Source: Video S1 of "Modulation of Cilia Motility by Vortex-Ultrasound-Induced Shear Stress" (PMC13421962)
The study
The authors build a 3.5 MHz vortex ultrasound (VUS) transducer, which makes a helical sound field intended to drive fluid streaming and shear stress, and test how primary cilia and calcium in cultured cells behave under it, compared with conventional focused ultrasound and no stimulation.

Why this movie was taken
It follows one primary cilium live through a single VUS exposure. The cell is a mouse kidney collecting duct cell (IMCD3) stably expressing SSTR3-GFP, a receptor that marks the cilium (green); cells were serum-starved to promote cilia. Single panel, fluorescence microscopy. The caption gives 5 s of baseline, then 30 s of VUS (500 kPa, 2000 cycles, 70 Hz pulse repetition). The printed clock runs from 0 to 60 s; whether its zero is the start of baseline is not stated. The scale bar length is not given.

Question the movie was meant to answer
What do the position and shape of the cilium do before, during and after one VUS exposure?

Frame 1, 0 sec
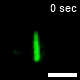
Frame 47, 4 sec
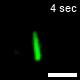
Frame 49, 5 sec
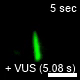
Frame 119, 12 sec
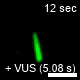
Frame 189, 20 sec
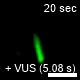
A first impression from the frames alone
The moving end switches at about 29 s: the base travels under a laterally confined tip, then the tip swings over a nearly still base. Seen: from 0 to 27 s the broad end moves sideways by nearly a fifth of the ciliary length. The narrow end wanders only a few percent and at 27 to 29 s is back near its starting sideways position, so in the image most of the early lean comes from the base moving. Between 29 and 30 s the base stops and the narrow end moves abruptly by more than a tenth of the ciliary length. It then ranges widely while the base stays almost still until about 48 s. The summary's 'mainly pivoted at a compliant base' fits the second phase only. Inference: the tip may have been weakly held (mucus, a neighbouring cell, the dish surface) while the cortex or field carried the base, and then come free. That would explain both the 24 s delay and the suddenness without a late onset of flow. Against this, the tip also slides along the shaft axis, and shared drift could happen to cancel a real tip swing.

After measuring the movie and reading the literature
Cilium's 'moving base' is largely shared drift
In this single movie the cilium's base seems to slide under a held tip for 29 seconds, but a faint speck beside it slides the same way for about half to two-thirds of that distance, and measured from the speck the tip, not the base, moves more in most comparisons.

This is one cilium in one movie. What cannot be tested comes first: whether the tip touches anything, whether the speck used below belongs to the same cell, and how much drift there is after 29 s.

The movie shows a kidney-cell cilium leaning one way for half a minute and then swinging the other way. The first reader saw the broad, probably basal, end slide under a nearly still tip until 29 s. As net raw displacement that is right: the base moves 5.6 px and the tip ends near its start, then the tip moves 11 px over a nearly fixed base. Yet even in raw coordinates the tip wanders more than the base in 11 of 11 ten-second windows.

A faint speck 20 px away gives a local reference. It moves right and slightly down with the base, by 67% of the base's shift at 24-27 s and about 53% by 27-30 s. The shared movement is present before the ultrasound starts. A synthetic speck with the same fading shows almost no false motion. Relative to the speck, the tip moves more than the base in 20 of 27 block pairs, against 4 of 27 raw, and the median pivot falls from 90% to 38% of the way to the tip. The tip's range nearly doubles, from 3.1 to 5.8 px. I infer that drift of the view or the cell cancels a real tip swing in the image.

Several measurements pull the other way. Step by step, speck and base correlate only at 0.49 (n=9), and in the last block the speck turns back while the base does not. From the end of baseline to 27 s the corrected base and tip move equally, in opposite directions. The tip is slower before 28 s (rms 0.70 against 1.24 px/s), although its range relative to the base is the same before 28 s and after 36 s (7.2 and 7.1 px). So a basal counter-motion of 1.5-2.5 px may be real, and would fit known compliant anchorage.

The swing at 29-30 s is real and the fastest, but comparable ones follow at 48.6 and 57.8 s, and projected length falls during it, so tilt contributes. Nothing requires a release. Movie S2 shows no base-led phase, but is a weak test.

The paper measures tip displacement only, with no base track or drift correction in the passages read. Its static example also shifts almost parallel to itself, by eye. The modest lesson is one of method: tip displacement in such recordings needs a base or fiducial reference.

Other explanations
1. Tip weakly tethered in the dish, base carried by cortex or field, then released (first reader): about 7%. For: net raw tip shift near zero, slower tip before 28 s, quiet spell at 15-25 s, fastest swing at 29.8 s. Against: the tip still wanders more than the base in 11 of 11 raw windows, moves about 3 px out and back at 8-14 s, and similar speeds recur at 48.6 s (2.09) and 57.8 s (-2.71 px/s) without a hold. Contact was never imaged.
2. Real basal counter-motion about a compliant anchor is most of the story, with little drift: about 15%. For: base-speck distance grows by 1.9-2.5 px after frame 100, increments correlate only weakly. Against: net speck shift of 3.5 px with controls excluding a fading artefact. It needs no held tip.
3. Tracking, threshold or text overlay: about 3% as the main cause. The overlay touches the base end near y=63-64, but base x agrees at two thresholds and does not jump when the text goes.

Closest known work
Nearest opened: PMC3555858 (conference abstract, read whole). Same: primary cilia under flow show rigid-body rotation, bending or hinging with rotation at the base, and may not return to the starting shape. Differs: 3D confocal at 3 Hz under flow; no held tip or change of pivot. What is left as new after my checks: nothing established; only the untested release idea.
PMC7105448 (passages): basal end neither free, clamped nor hinged; actomyosin-driven basal body motion; tip held by an optical trap on purpose.
PMC3541542 (commentary, passages): long-lasting cilium-cilium contacts, a known form of held tip; no release event, and no second cilium seen here.
PMC13421962 (source, passages and figures): same experiment, tip displacement only.
Young 2012, Resnick 2015 and Battle 2015: seen only as citations, not opened.

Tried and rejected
Held-tip reading tested with a local fiducial: not supported, but not excluded. My own first claim that the early pivot is at 25-32% was window-dependent: over all 27 block pairs the median is 38%, middle half 26-51%, so it was widened and the likelihood lowered from 85% to 75%. 'Movie S2 shows no held phase' was weakened, since the range test does not discriminate. The reader's strict refuter, tip as free before 29 s as after, is split: equal base-relative range (7.2 and 7.1 px), unequal speed (0.70 and 1.24 px/s rms). Duplicate frames: none. Speck bias from fading: at most about 0.1-0.2 px. Late drift correction failed for lack of signal. Literature searches found nothing closer.

